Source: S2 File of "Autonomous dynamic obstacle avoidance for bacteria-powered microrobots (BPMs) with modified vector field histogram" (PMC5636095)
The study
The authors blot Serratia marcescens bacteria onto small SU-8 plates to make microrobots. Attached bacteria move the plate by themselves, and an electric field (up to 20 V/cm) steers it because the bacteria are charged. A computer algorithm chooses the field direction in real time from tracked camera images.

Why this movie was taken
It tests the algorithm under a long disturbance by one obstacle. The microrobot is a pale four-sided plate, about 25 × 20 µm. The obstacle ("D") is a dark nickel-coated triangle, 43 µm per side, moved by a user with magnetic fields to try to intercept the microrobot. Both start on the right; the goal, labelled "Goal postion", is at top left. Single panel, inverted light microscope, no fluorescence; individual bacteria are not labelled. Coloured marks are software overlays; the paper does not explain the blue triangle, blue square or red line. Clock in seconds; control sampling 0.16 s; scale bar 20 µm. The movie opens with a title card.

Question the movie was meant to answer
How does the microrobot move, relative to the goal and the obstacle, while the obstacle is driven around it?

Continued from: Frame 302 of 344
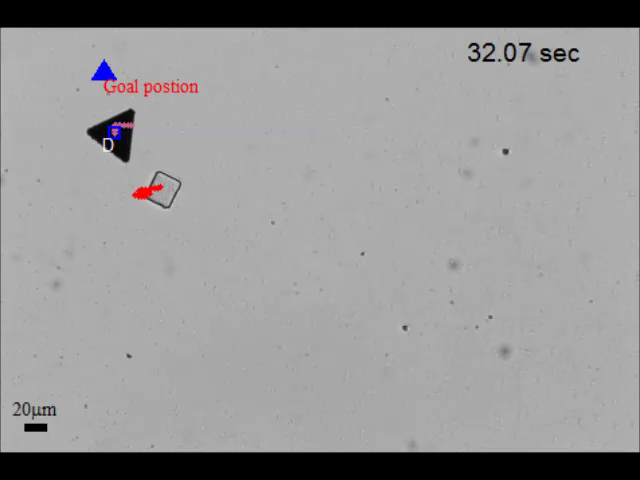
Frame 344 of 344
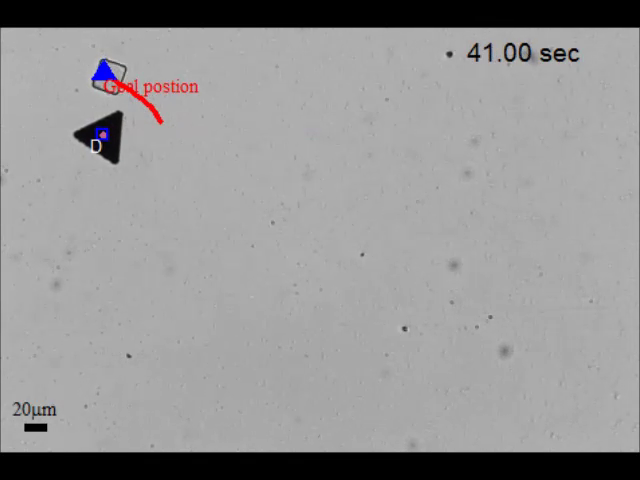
The charged *Serratia* carpet carries the plate around the triangle's flank to the goal. The plate first moves alongside the triangle at 6–11 µm/s, then bends goalward as it clears the nearest corner, speeding up to about 20 µm/s. It passes that corner with only some 5–6 µm to spare near 39.7–40.1 s, without contact, and finishes within about 6 µm of the goal marker.

The loose speck, roughly 300 µm away, makes the same turns and also accelerates to just over 20 µm/s while the triangle is still. This again supports a chamber-wide field change, though bulk flow is not excluded. The carpet clearly has not lost its ability to be steered.

The plate turns clockwise throughout, by about 170° in 9 s and fastest near the end, at over 20°/s, while its path bends counterclockwise. Flagellar torque is the likeliest cause, as the triangle moves little; a prevalence of clockwise motion has been reported for similar bacterial carpets guided by electric fields (PMC7805739). This sustained spin is the strongest evidence yet that the plate's orientation does not set its heading. The bacteria probably supply spin and modest bias; the field on their charge sets the route.

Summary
The attached *Serratia* give the SU-8 plate thrust, torque and charge. From the published design, an electric field pulls on that charge, and the computer chooses its direction. From 0 to about 7 s the plate ran almost straight toward the goal, speeding up gradually from about 15 to 18 µm/s, and to about 20 by 12 s. Near 7.2 s it bent away from the approaching triangle, and near 9.3 s it made a partial return. At about 13.5 s it bent away more sharply, then passed beside the triangle with a gap of about 6 µm near 17.5 s. From about 20 to 26 s it slowed to 6–7 µm/s, and just after 26.8 s it backed away at about 25 µm/s. From about 28.2 to 31.3 s it swung to and fro several times, then went around the triangle's other flank, again passing within 5–6 µm near 40 s and reaching the goal by 41.00 s. The plate turned slowly in both senses, then clockwise by about 170° from 32 s on, largely independently of its path. Viscosity explains the lack of coasting. Flagellar and electric contributions were never separated. Distances rest on the scale bar, by which the triangle measures about 48 rather than 43 µm, so they may be some 10% high.

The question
The plate goes straight while its route is open (frames 151–178), then veers as the triangle closes in (192). It skirts the obstacle while that covers the direct route (207–242), backs off when progress stalls, alternates between two directions (277–302), and circles to the goal (344). It came within about 5–6 µm of the triangle, with no contact seen.

The movie answers how the plate moves clearly, and supports the authors' statement that the obstacle kept blocking the path, though only from roughly frame 207. It answers the cause only partly: the field commands are not shown, there is no field-off or bacteria-free control, and this is one run.

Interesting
First, the plate's rotation changes sense and rate (frames 262, 277, 344), often with the triangle nearly still. Changing flagellar torque across the carpet could cause this. Confidence is moderate, since floor contact may contribute, and jerks of 3–4° coinciding with triangle flips (near 14.2 and 18.8 s) show that local flow can turn the plate at short range. Fluorescent flagella, or plates with paralysed cells, would test it.

Second, a loose speck hundreds of micrometres away shares the reversal at 26.8 s, most later swaps and the final turn, but it hardly moves from 28.1 to 29.5 s while the plate swings. The plate lags it by about 9 µm/s before 26.8 s and by little on average after 30 s. A shared field or bulk flow, plus a steady offset and a push of 5–6 µm/s fixed to the turning plate, describes this better than either addition alone. Confidence is moderate for sharing, low for a flagellar push, because several quantities are fitted to one run. Neutral and charged tracer beads, with field-off intervals, would separate these.

Third, the plate slows (250–277), then retreats fast. This argues against exhausted cells and suggests opposing thrust or transient floor drag. The to-and-fro that follows probably shows the controller, not the cells, hesitating between two routes. Confidence is low for the slowing and moderate for the hesitation; logging the field and plate height would help.

